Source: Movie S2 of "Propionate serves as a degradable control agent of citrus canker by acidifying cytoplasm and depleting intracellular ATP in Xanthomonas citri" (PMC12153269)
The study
The authors expose Xanthomonas citri subsp. citri (Xcc), the bacterium that causes citrus canker, to propionate salts (sodium, SP; potassium, PP; ammonium, AP) and examine the growth and physiology of the cells.

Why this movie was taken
It is part of a time-lapse set following single cells on pads without propionate or with one of the three salts. This one shows the wild-type strain CQ13 on an XVM2 medium agarose pad containing 50 mM sodium propionate, imaged at 28°C. It is a single greyscale field; no fluorescent marker is mentioned. Cells are dark rods on a grey background (it looks like phase contrast, but the available text does not name the optics). The printed label gives minutes of treatment with SP, from 0.0 to 100.0 min; there are 6 frames, so about 20 min apart if evenly spaced. No scale bar is visible in the frames shown. The untreated control is a separate movie.

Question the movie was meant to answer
What do individual cells do over time on a pad containing sodium propionate, in terms of length, division and appearance?

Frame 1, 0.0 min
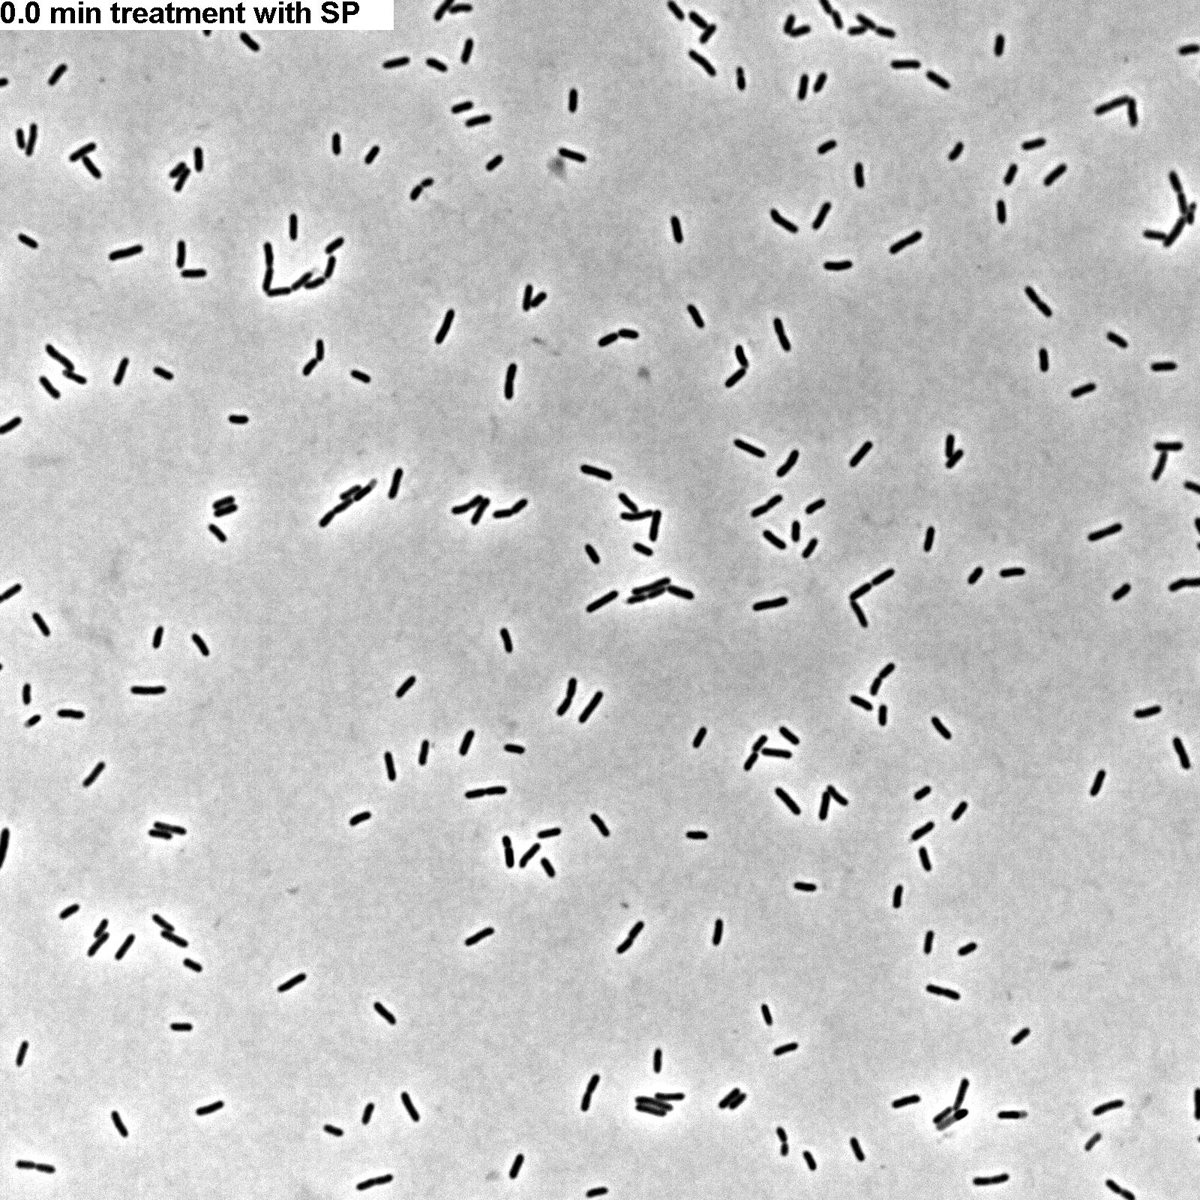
Each dark rod is a single *Xanthomonas citri* cell, a Gram-negative plant pathogen that normally lengthens by inserting new wall and membrane, copies and segregates its chromosome, then constricts at midcell, where the FtsZ-based machinery builds the septum. XVM2 is a medium designed to mimic the leaf's intercellular fluid, so these cells should have what they need to grow. The pad adds 50 mM sodium propionate. In other bacteria, undissociated propionic acid crosses the membrane, releases protons inside and leaves the anion to accumulate; its product propionyl-CoA can also inhibit central enzymes such as pyruvate dehydrogenase (reviewed in PMC12671195). The movie tests whether elongation, division and cell integrity continue under that load, though sodium and added osmolarity come with the salt.

At time zero the population looks largely intact and unsynchronised. Short single rods, probably recently born, lie among rods about twice as long, several with a midcell constriction, and end-to-end pairs joined at an angle that have probably just divided or are about to separate. Nearly all cells are uniformly dark, which suggests dense, retained cytoplasm. A few rods instead have one sharply bounded pale pole beside a dark body, which neighbours in the same focus lack; their cytoplasm has probably drawn back from the envelope there, as in plasmolysis. The constrictions were probably begun before the labelled start, so they do not yet show that division proceeds in propionate.

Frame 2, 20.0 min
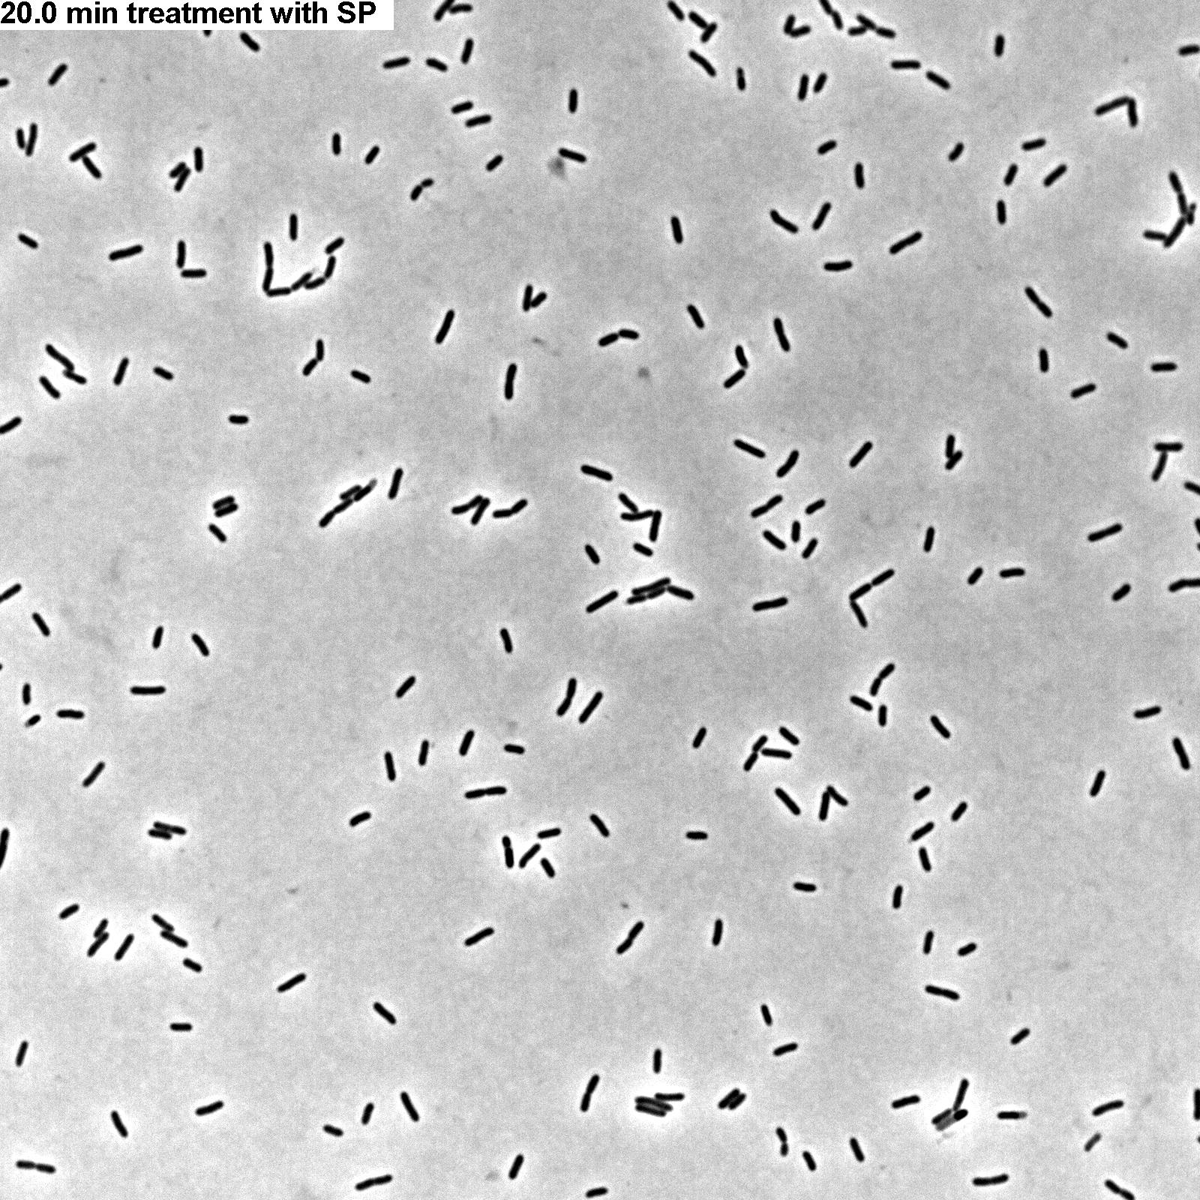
The cells have stayed intact but show no growth over the first 20 minutes in propionate. The median rod has changed length by well under 1%, and no new daughter pair appears. Rods already pinched at midcell remain joined with about the same constriction, and the angled end-to-end pairs keep their geometry. This suggests that both elongation and septum closure are stalled or nearly so, possibly because acid entry and anion build-up drain energy or disturb metabolism, although nothing here measures pH or metabolites. In the authors' separate untreated movie, cells on plain XVM2 had already lengthened by about 5% in the same interval, so transfer to this kind of pad does not by itself stop growth. That difference is small, however, and one interval cannot separate arrest from a brief lag caused by the salt.

The cells stay dark and sharply outlined, with no burst of lysis or widespread loss of cytoplasm. Any early effect therefore looks more like growth inhibition than rapid killing, though dead cells can also stay dark.

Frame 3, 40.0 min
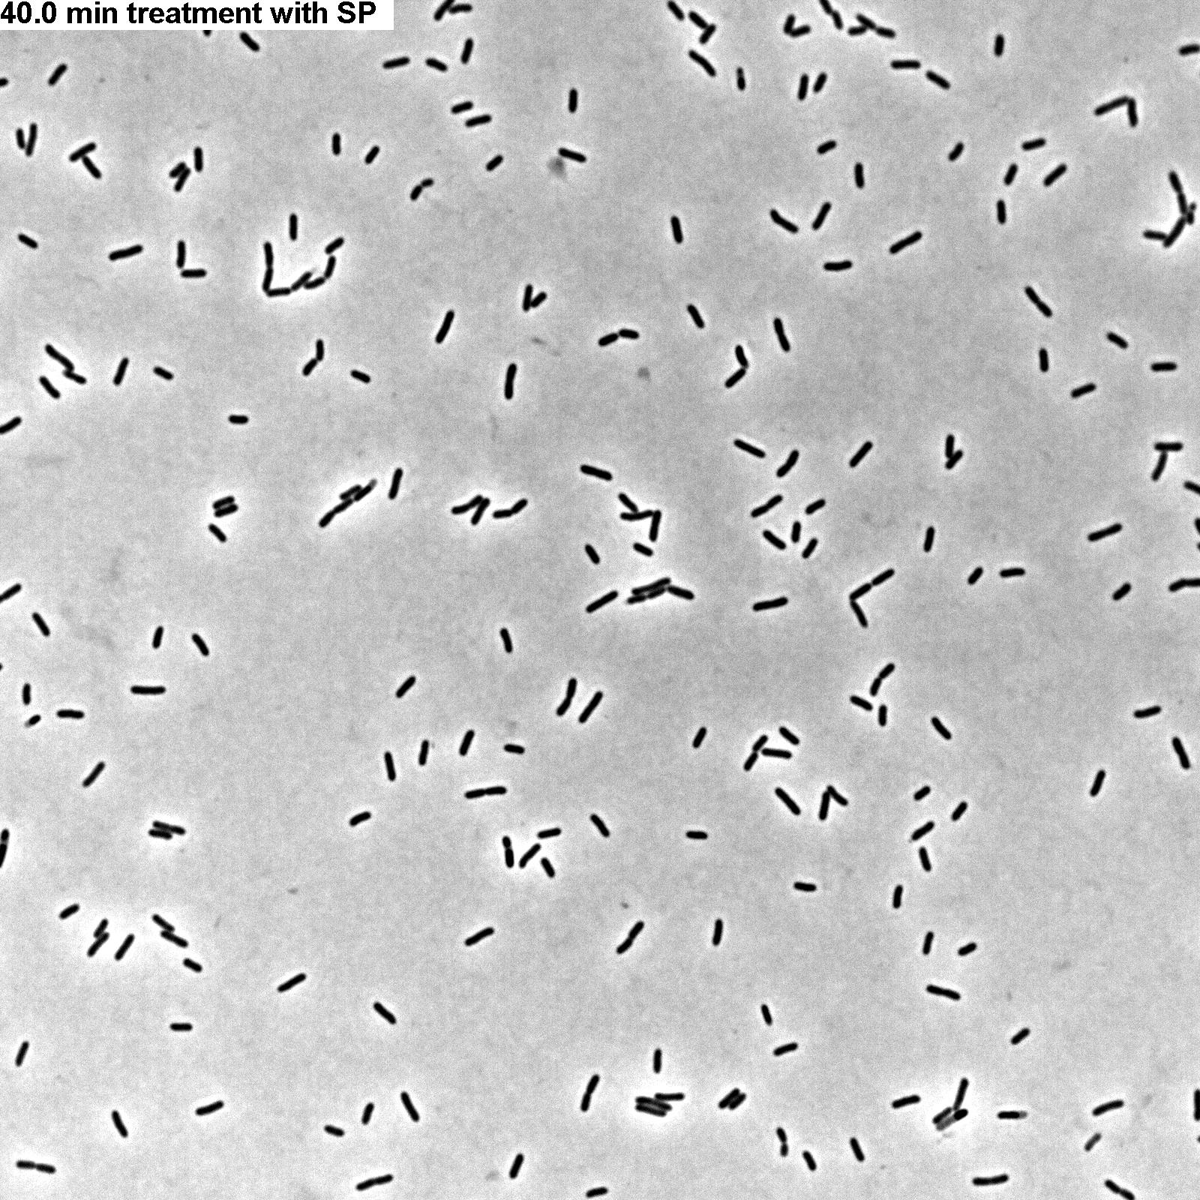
Growth remains stalled at 40 minutes. The rods keep their lengths and widths to within about 1%, the constricted cells are still joined, and the angled pairs have not been pushed apart by elongating daughters. In the untreated movie the cells were about a tenth longer by this time and some had divided, so near-arrest is now more likely than merely slow growth.

A rod cut off by the field edge, continuously dark at first, now has a pale band between two dark blocks, while its outline continues across the band. A rod elsewhere has a narrower gap at an off-centre constriction. These could be late septa, but a septum completed without growth would be odd, and an unbroken outline fits cytoplasm drawing back locally from the envelope and leaving a water-filled periplasmic space, as in plasmolysis.

Elongation and division appear to be held back together. If septation alone were blocked, the rods should lengthen into filaments, and they do not. That fits a broad limit on energy or biosynthesis, probably from acid and propionate build-up, although salt stress remains possible. Nearly all cells stay dark and do not swell or lyse, so their envelopes appear to be holding.

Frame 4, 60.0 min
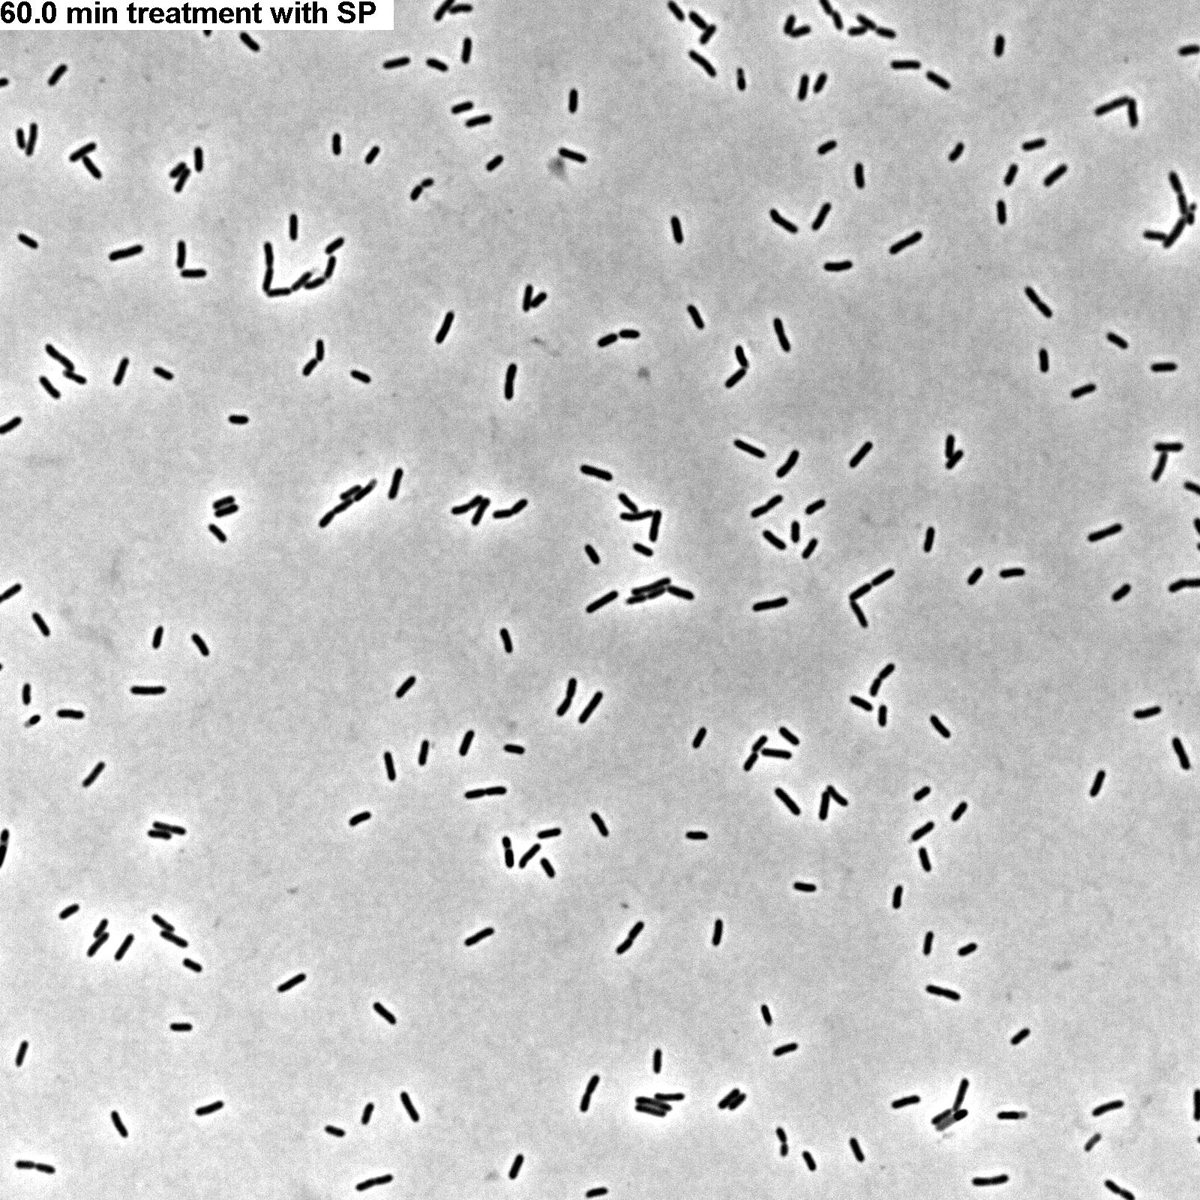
Growth of the population is still arrested at 60 minutes. Long rods, short rods and joined pairs keep nearly the same lengths and constrictions, with a median length change of about half a percent since the start, and no cell visibly completes division. In the untreated movie rods that had not yet divided were about a fifth longer by now, so any remaining growth here must be far slower than normal.

The stall holds cells of every length, from short rods to those pinched at midcell, so a block at one cell-cycle step is unlikely. Wall synthesis for elongation and for the septum both draw on energy and precursors, and a shortage of either, perhaps from propionate's acid load or metabolic interference, could stop both.

A few cells do change inside. One long rod's cytoplasm has begun to pull back from a pole, leaving a small pale cap. In a short rod near the field edge the pale pole is a little larger than before, and the pale gaps in the edge-cut rod and at the off-centre constriction persist. These rods keep about the same outline, so the cytoplasm is probably retracting locally, by loss of turgor or membrane damage, rather than the cell shrinking or dividing. Most cells remain dark and unswollen. Whether they are dormant or already dead cannot be read from their appearance; regrowth after propionate removal would tell.

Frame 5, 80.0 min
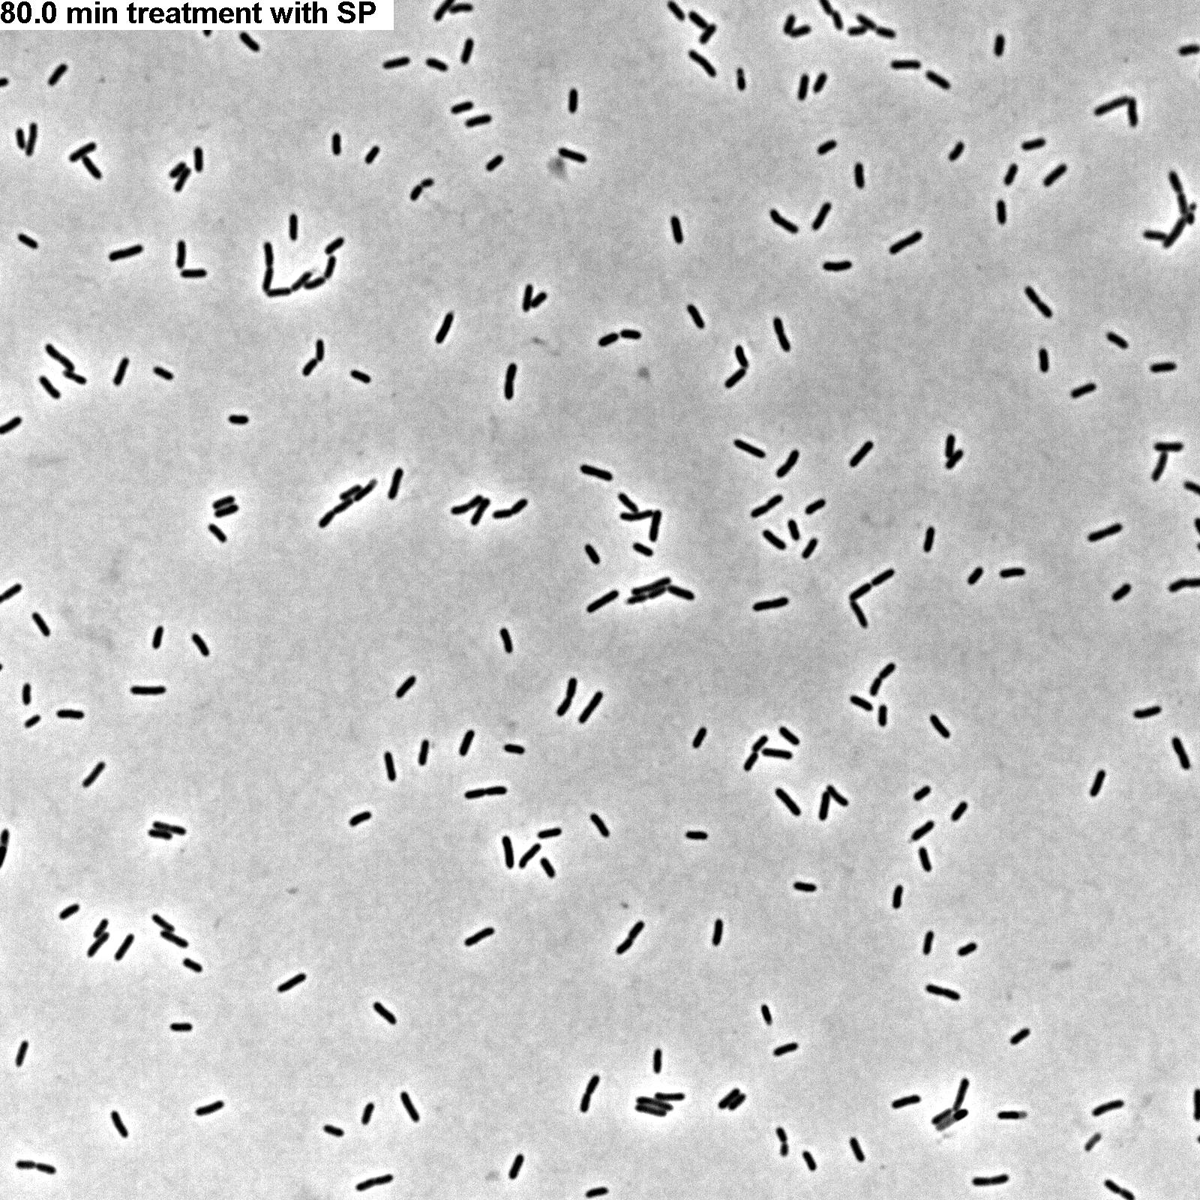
The growth arrest holds at 80 minutes: rods of every length keep their size to within about 1%, joined pairs remain joined, and no cell visibly completes division. Even a four-hour doubling time would have lengthened the rods by about a quarter by now. In the untreated movie, cell-covered area had grown by about 40% and many rods had divided. The sustained block fits propionate continuing to load the cells with acid and anion, with no sign yet that they are adapting or consuming it fast enough to resume growth.

The cytoplasm of a few cells moves in opposite directions. The rod with the off-centre gap is now dark along its whole length, and the short rod with the pale pole has filled that pole, both within nearly unchanged outlines. A septum would not reopen, and neighbours stay equally sharp, so in both cells retracted cytoplasm has probably swelled back against the envelope, which means those gaps were reversible and not divisions. The long rod with the pale cap does the reverse, as its dark body retreats further from the pole. Refilling shows that loss of contact with the envelope need not mean lysis, but water can move passively, so it does not prove viability.

One short rod in a loose cluster has tilted without lengthening, so it probably shifted passively on the pad. Gross lysis is still absent.

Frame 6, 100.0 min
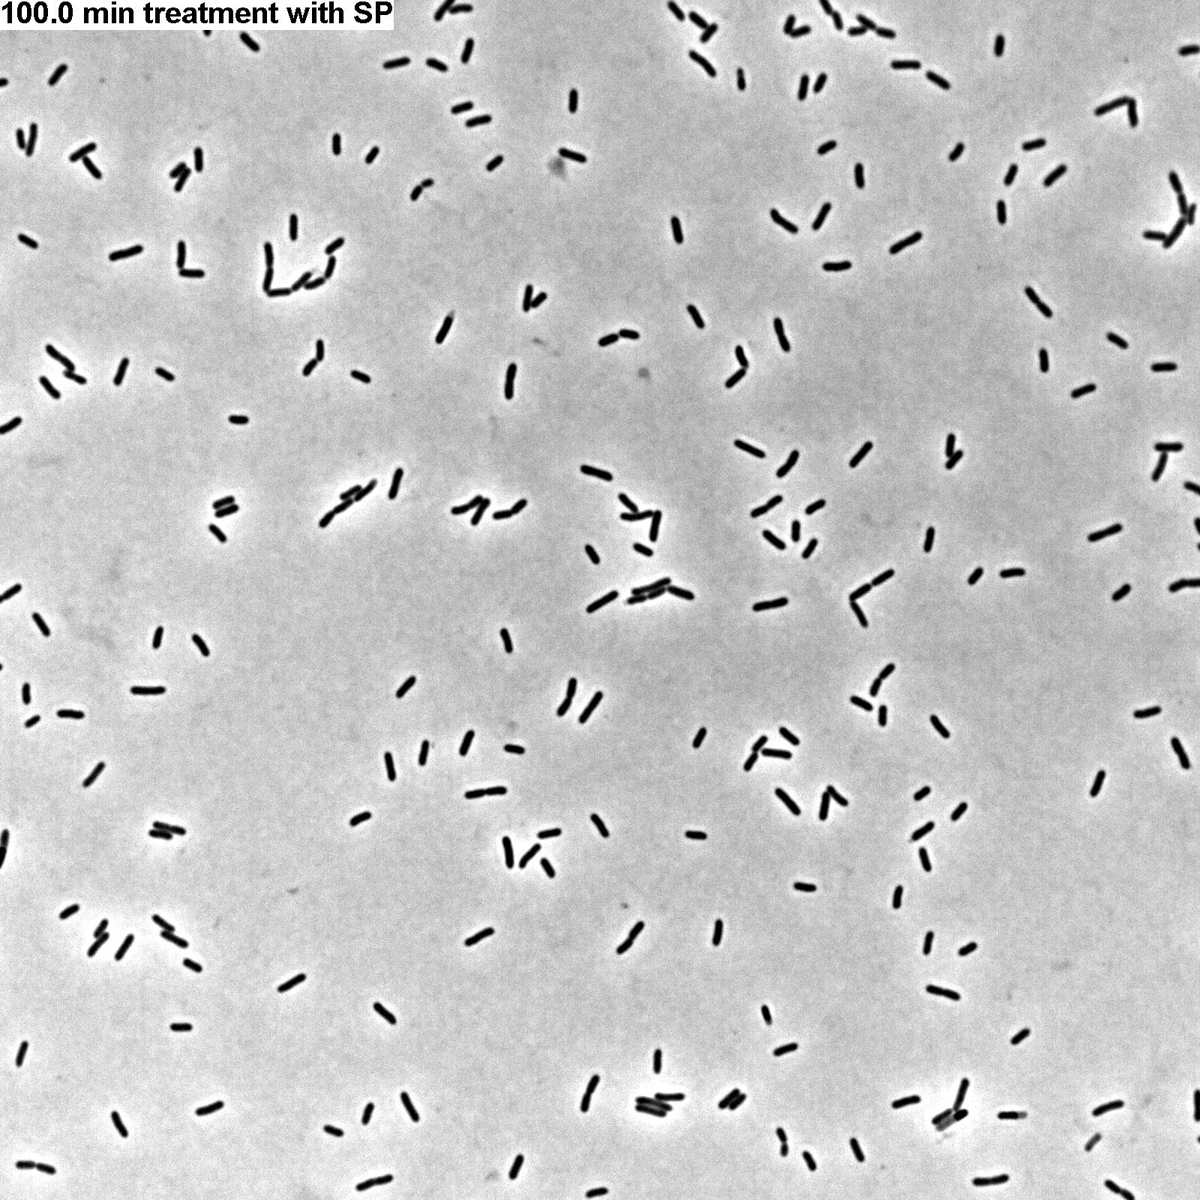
The cells finish the movie still arrested: across the last 20 minutes long rods, short rods and pinched pairs keep their size and shape, and no division completes. Over the full 100 minutes the median rod has lengthened by only about 1%, where even a four-hour doubling would have added about a third, so elongation has essentially stopped, with no sign of recovery. The authors' untreated movie shows cell-covered area rising about 1.6-fold over the same time with repeated divisions, which argues against a simple pad lag.

One long rod is the clearest exception to the unchanged appearance. Its dark body has shortened by about 15% since the start and a pale, tapering cap now fills the vacated pole, so its cytoplasm has retracted or partly leaked while the envelope stayed behind. The two cells that refilled earlier remain dark, and the pale band in the edge-cut rod persists.

The short rod that tilted in the loose cluster has swung back upright without lengthening. It is probably loosely held and rocking in pad fluid; weak flagellar activity cannot be excluded, so the movement is no proof of life.

With no filaments and no lysis, the outcome is a joint halt of growth and division with rod shape preserved. Energy drain, acidification or disturbed propionyl-CoA metabolism could each cause this, but the movie does not separate them. A matched non-propionate sodium salt would test salt stress, and washout would show whether the arrest is reversible.

